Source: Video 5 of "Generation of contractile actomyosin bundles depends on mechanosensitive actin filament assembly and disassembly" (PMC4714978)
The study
The authors film actin bundles in cultured U2OS human osteosarcoma cells and disturb proteins that build or take apart actin filaments, or that generate tension. They distinguish dorsal stress fibers (attached to a focal adhesion at one end, without myosin II), transverse arcs (curved, contractile bundles roughly parallel to the leading edge) and ventral stress fibers (contractile, with a focal adhesion at each end).

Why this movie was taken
It shows a cell depleted of cofilin-1, a protein that disassembles actin filaments, by siRNA. The cell also expresses GFP-actin, transfected 24 h before imaging, which reports actin; the signal is displayed in red. Single panel, one cell, live fluorescence microscopy on fibronectin-coated glass. One image every 15 s, 250 frames, about 62.5 min in total; played at 15 frames/s. No clock or scale bar is visible in the first and last frames. An untreated control cell is in a separate movie.

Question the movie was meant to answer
How do the actin bundles of a cell with little cofilin-1 behave over about an hour?

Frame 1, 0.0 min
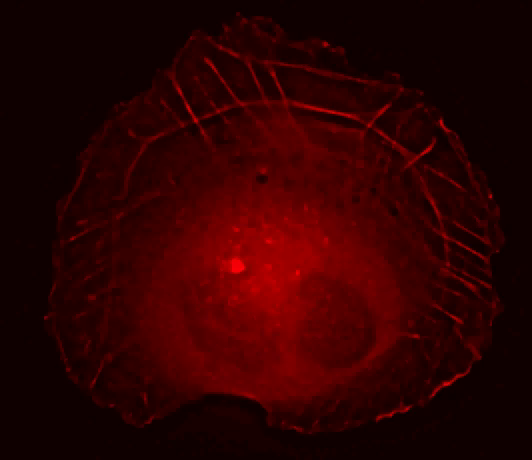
This spread U2OS cell carries a contractile actin network, here with little cofilin-1 to dismantle it. In such cells, dorsal stress fibers normally elongate from focal adhesions, while transverse arcs assemble behind the leading edge with myosin II, flow inward along with the dorsal fibers, fuse, and can mature into ventral stress fibers. Cofilin-1 severs and disassembles older filaments, returning monomers for new assembly. The experiment asks whether bundles still flow, merge and turn over without that activity.

At the start, GFP-actin shows that the cell can still build an organized network. Radial bundles, probably dorsal fibers, run inward from near the edge, and several cross or join a long arc that follows the front and one flank. The arc bends where it meets some of them, which suggests tension at these junctions. A straighter bundle nearer the front spans between radial fibers and could be an arc or a ventral fiber; adhesions and myosin are unlabelled. Actin-rich, irregular margins suggest ruffling, and the concave, smooth margin near the nucleus is probably the rear. The diffuse central signal reflects unbundled actin and thicker cytoplasm, around one clear nucleus and possibly a second. Flow and turnover cannot be judged yet.

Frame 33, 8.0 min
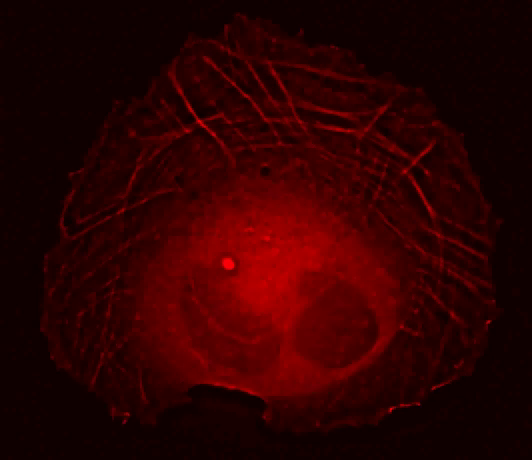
The cell keeps assembling bundles even with little cofilin-1, while its most prominent arc comes apart locally. The frontal radial fibers lengthen inward while their outer ends stay nearly fixed, which fits dorsal fibers polymerizing at adhesions and being drawn centrally. Several thin arcs become distinct behind the thick arc, forming a mesh with the dorsal fibers' inner ends. Focus may help reveal them, and their inward speed is not yet clear.

The thick arc fades in its middle within the first few minutes, leaving two segments that remain held where they cross radial fibers. Neither end visibly snaps back, so the arc probably thinned or splayed into finer strands rather than rupturing under high tension; residual disassembly is also possible. The surviving segments hardly advance inward, hinting at slow flow or firm anchorage. Brief ruffles come and go along the margin without a clear net advance, showing that peripheral actin is still dynamic.

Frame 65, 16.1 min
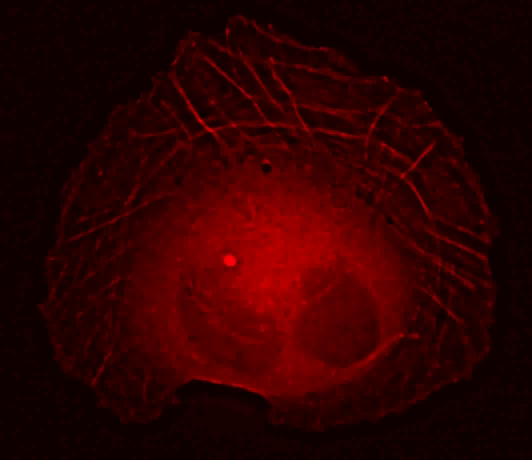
The cell replaces its broken arc with a neighbouring one rather than closing the original gap. By about 12 min one continuous bundle again spans the front, but in mid-front it runs roughly 3% of a cell width nearer the nucleus than the old arc. It links new strands that cross the thickest radial fiber to a parallel bundle that was already present, thinner, behind the old arc's flank segment. Myosin II probably drew these strands into line, though new filament assembly could also contribute. The old flank segment stays separate just ahead of the new arc and loses about half its GFP-actin signal since the start, so its filaments are splaying, being recruited elsewhere or disassembling.

The new arc is probably contractile: one frontal radial fiber now bends where it meets the arc, and another, nearer the flank, changes from straight to curved. Both resist the pull, presumably through adhesions at their outer ends. Once formed, the arc creeps inward only slowly, so lateral splicing is outpacing flow.

Meanwhile, the inner mesh of thin arcs and some radial-fiber tips fade. Merging, remaining disassembly or a focus shift could explain this, so low cofilin-1 has not visibly frozen the network. The cell outline stays nearly unchanged.

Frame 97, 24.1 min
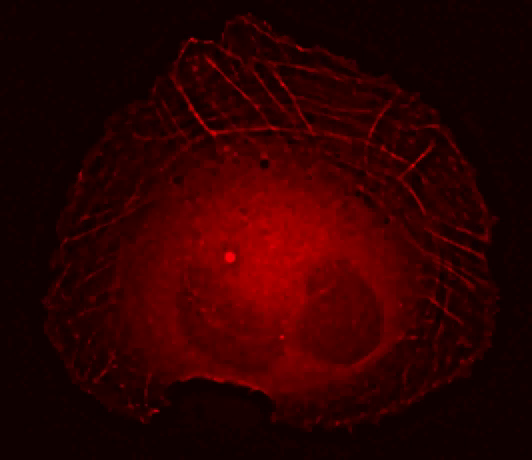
The cell is turning its crisscrossed front into a simpler, probably load-bearing frame of arc and radial fibers. The thickest frontal radial fiber initially crosses the arc, but its inward tail shortens and is gone by about 20 min, leaving a sharp corner where fiber and arc meet. The arc's extension toward the flank beyond this corner also fades, so tension may now pass from the arc into the fiber and its presumed adhesion. Such dorsal fiber-arc coupling is a known route toward ventral fibers, though conversion is not shown here.

Fine strands behind the arc disappear too. They could have disassembled, merged into the arc or left focus, so low cofilin-1 has not visibly preserved every bundle. The arc itself persists and creeps only slightly inward, suggesting that the attached radial fibers restrain it. Thin strands nearer the front become more distinct, possibly young arcs or a splaying bundle. At the rear, the concave notch widens as the neighbouring lobe draws back, while the front gains little ground.

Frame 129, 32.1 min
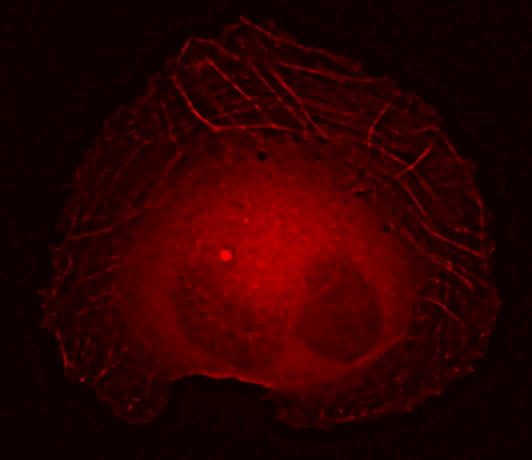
The cell is fusing separate bundles into longer ones that probably share tension, rather than sweeping them into the centre. On the flank, a short arc segment and a nearby radial fiber, separate at first, become a single curved bundle reaching toward the margin. In other work, fusion of dorsal fibers with arcs can produce ventral fibers (PMC3718327), but adhesions at both ends would have to be shown. The corner between the thickest frontal radial fiber and the main arc softens only partly, its sharpest turn easing from about 32 to 25 degrees, so the two still meet at a junction even as the fiber begins to bow.

The main arc creeps inward until about 28 min and then shifts slightly forward beside this junction while the radial fibers' outer ends stay put. Inward flow therefore stalls or locally reverses there, perhaps because the anchored fibers pull back. One frontal radial fiber grows inward past the arc, which fades beyond that crossing. Between the radial fibers, fine transverse strands become more distinct, probably new arcs or splayed arc filaments that accumulate without clearing inward. The rear margin flattens as one side of the notch draws forward.

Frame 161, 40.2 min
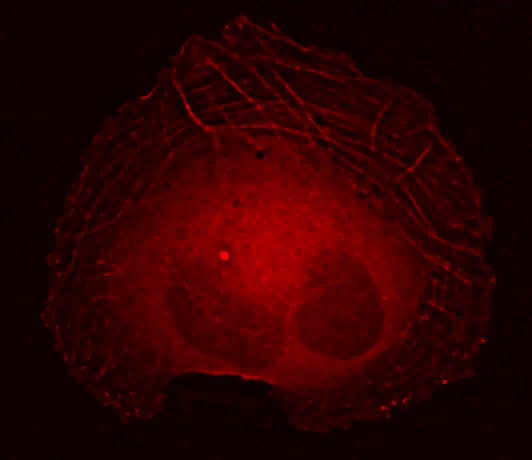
The cell rebuilds and splices its arcs sideways while they barely flow inward at mid-front. The main arc had faded beyond a frontal radial fiber, but it now continues past that crossing and lines up with strands curving down the flank, forming a long set of nearly parallel bundles. Recruitment and alignment of finer strands, probably by myosin II, would explain this better than transport, because the arc itself hardly advances.

The corner where the thickest radial fiber meets the arc sharpens slightly again and shifts a little outward, with faint strands emerging inward of it. The two remain a junction that still pulls and rearranges. Thin transverse strands between the radial fibers and arc become clearer and persist close to it, suggesting that arc material gathers here without being cleared, as reduced disassembly could allow. Toward the flank, strands do creep inward, by less than 1% of a cell width over the interval.

The flank margin draws back slightly as its edge bundle dims, and brief actin-rich ruffles near the rear show that assembly at the periphery continues.

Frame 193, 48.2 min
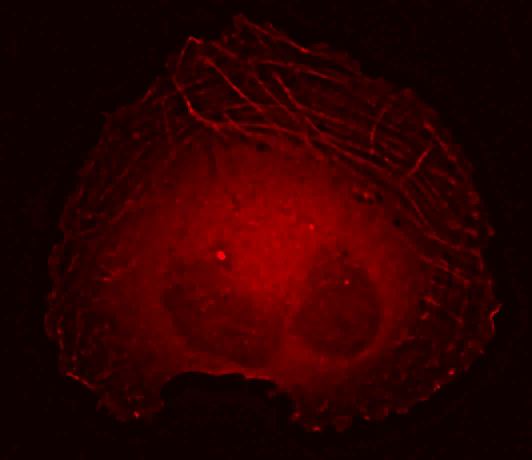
The cell keeps redistributing pull through its front, and inward movement now differs along it: the arc beside the thickest radial fiber stays nearly in place, while transverse strands nearer the flank drift inward at about 0.1% of a cell width per minute. The sharp junction between that fiber and the arc opens into a gentler curve, its sharpest turn easing from about 30 to 18 degrees; the bend now spreads along the arc toward mid-front and up the fiber closer to its outer end. Arc contraction against a fixed adhesion could produce this, with strands joining from the side perhaps adding pull. The short inward tail at the junction fades by the end.

The arc beside this junction dims and becomes less even while neighbouring strands gain definition, so its filaments are probably splaying again. Another frontal radial fiber, straight at first, gradually curves at its inner end into a transverse strand, suggesting a new dorsal fiber-arc coupling.

Fine parallel strands persist near one flank, but the long bundles on the other break into shorter, fainter pieces. Low cofilin-1 therefore accompanies slow flow without preserving every bundle, although focus may contribute. Ruffles flicker along the sides with little net advance.

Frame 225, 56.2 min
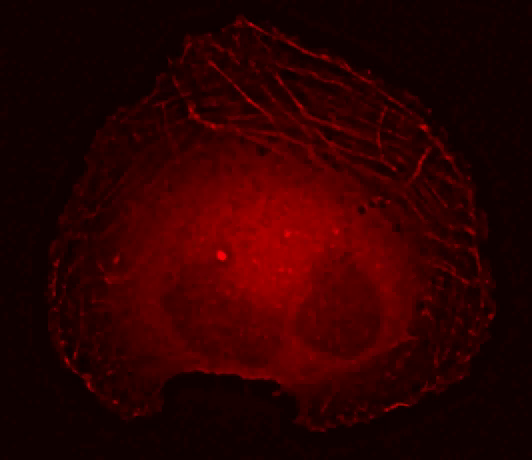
The inner framework gives way inward in one abrupt step, after half an hour of near-stall at mid-front. At about 53 min the main arc and the transverse strands in front of it slip together toward the nucleus by roughly 1% of a cell width in under a minute, many times their usual drift. The cell margin, the nuclei and the junction with the thickest radial fiber hardly move, so this is local release of stored tension and not displacement of the whole cell. Some resisting link or adhesion probably yielded, but no single break is visible.

The thickest radial fiber is a candidate for weakening: its outer stretch loses more than half its GFP-actin signal across this interval, while its inner part dims less and its junction holds. The frontal radial fiber that had curved into a transverse strand keeps its bend, and that strand moves inward and grows more distinct, supporting dorsal fiber-arc coupling.

Short edge segments at the front and adjoining flank become, by about 56 min, an almost continuous line of GFP-actin. The edge does not advance with it and draws back slightly along the flank, so this is more likely a folded ruffle or filaments being gathered into an edge bundle than productive protrusion. Fading of the thick fiber and of long flank strands suggests turnover persists despite low cofilin-1, perhaps through residual cofilin or related factors such as ADF, though focus may contribute.

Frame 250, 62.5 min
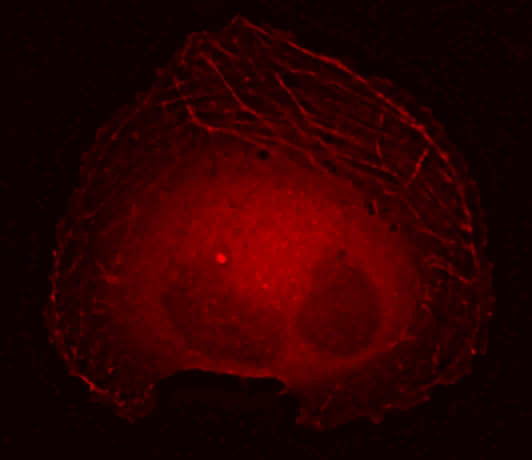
The cell goes on moving its arcs inward, still slowly but more steadily than before. The main arc and the transverse strands ahead of it drift toward the nucleus at roughly 0.1 to 0.2% of a cell width per minute, while the bend near the thickest radial fiber changes least. That fiber has become faint along its outer stretch, so weaker restraint could explain the renewed movement.

The edge line becomes a smoother, more continuous bundle along the front and flank, with a thin, uneven rim of cell now visible outside it on the flank. This favours a new arc or edge bundle, perhaps gathered and straightened by myosin II, over the folded ruffle I considered earlier.

Another frontal radial fiber, straight until about 58 min, develops a kink by about 59 min and keeps it, its inner part turning toward the transverse strands. Its outer end barely moves, so the inward-drifting network is probably pulling sideways on an anchored fiber. The curved fiber near the flank instead thins in its middle and separates into two pieces without obvious recoil, suggesting local disassembly or loss of strands, although focus may contribute.

Over the hour, this cofilin-1-depleted cell splices, bends and loses bundles while its arcs move inward slowly and unevenly.

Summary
Dorsal fibers in this spread cell are anchored near the margin, presumably at adhesions, and meet transverse arcs that probably carry myosin tension. GFP-actin shows radial bundles crossing a long arc at 0 min. The arc faded in its middle by 8 min, and by about 12 min a new arc, spliced from new strands and a parallel bundle behind the old one, had replaced it. This arc crept inward until about 28 min, shifted slightly forward by about 35 min, stayed nearly still at mid-front, slipped inward abruptly at about 53 min and then kept drifting inward. Toward the flank, strands moved inward slowly through most of the hour. Meanwhile the network remodeled. The thickest radial fiber lost its inward tail by about 20 min, formed a shifting corner with the arc and faded along its outer stretch after 48 min. Fine transverse strands accumulated ahead of the arc by 32-48 min, and other frontal radial fibers curved into them between 40 and 60 min. Several flank bundles fragmented or faded, while one short radial fiber lasted the hour. After 48 min a continuous bundle formed along the front and flank margin. The front gained no ground, the flank drew back slightly and the rear notch widened.

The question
The movie answers much of it. With little cofilin-1, this cell's bundles still form, join, bend, splay and fade, but its arcs move inward slowly and in fits: about 0.03-0.08% of a cell width per minute averaged over the hour, with a stall between roughly 28 and 50 min. In the control cell's movie, arcs measured the same way move about 0.17-0.36% per minute, merge as they go and leave thick, straight bundles. Comparing 28.4, 48.2 and 62.5 min shows the stall and late drift; 32.1 and 48.2 min show thin strands gathering between radial fibers; 0 and 62.5 min show many original bundles gone or altered. Clear maturation into thick ventral fibers did not appear, although adhesions and myosin are unlabelled. Reduced disassembly could explain the slow, meshlike network: normally arcs move toward the nucleus and disassemble before reaching it (PMC3718327), and inactivating cofilin-1 halved cortical actin flow in melanoma blebs (PMC8253594). One cell per condition, differing cell shapes and possible residual cofilin or ADF still limit the conclusion.

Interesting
1. The cell probably has two nuclei, seen as paired dark ovals from about 8-15 min onward. LIMK2-cofilin signalling has been linked to failed abscission and multinucleation in lung cancer cells (PMC6509838), so this may be an earlier division failure. Confidence is moderate for two nuclei and low for the cause. DNA staining and binucleation counts in control, depleted and rescued cells would test it.

2. Thick central cytoplasm, with a small vacuole at its front, moved toward the arc by about 6% of a cell width between 0 and 48 min, then back by about 2% as the arc drifted inward again. Arc and cytoplasm may push against each other, or pressure from the contracting rear may drive the advance. Confidence is high for the movement and low for the mechanism. Volume imaging and local arc ablation would help.

3. The arc and its neighbouring strands slipped inward together within a minute at about 53 min, while the thickest radial fiber was losing its outer actin. An anchor may have weakened until stored tension was released. Confidence is high for the slip and low for the cause. Adhesion and myosin markers with traction measurements, or ablation of that fiber beforehand, would test it.

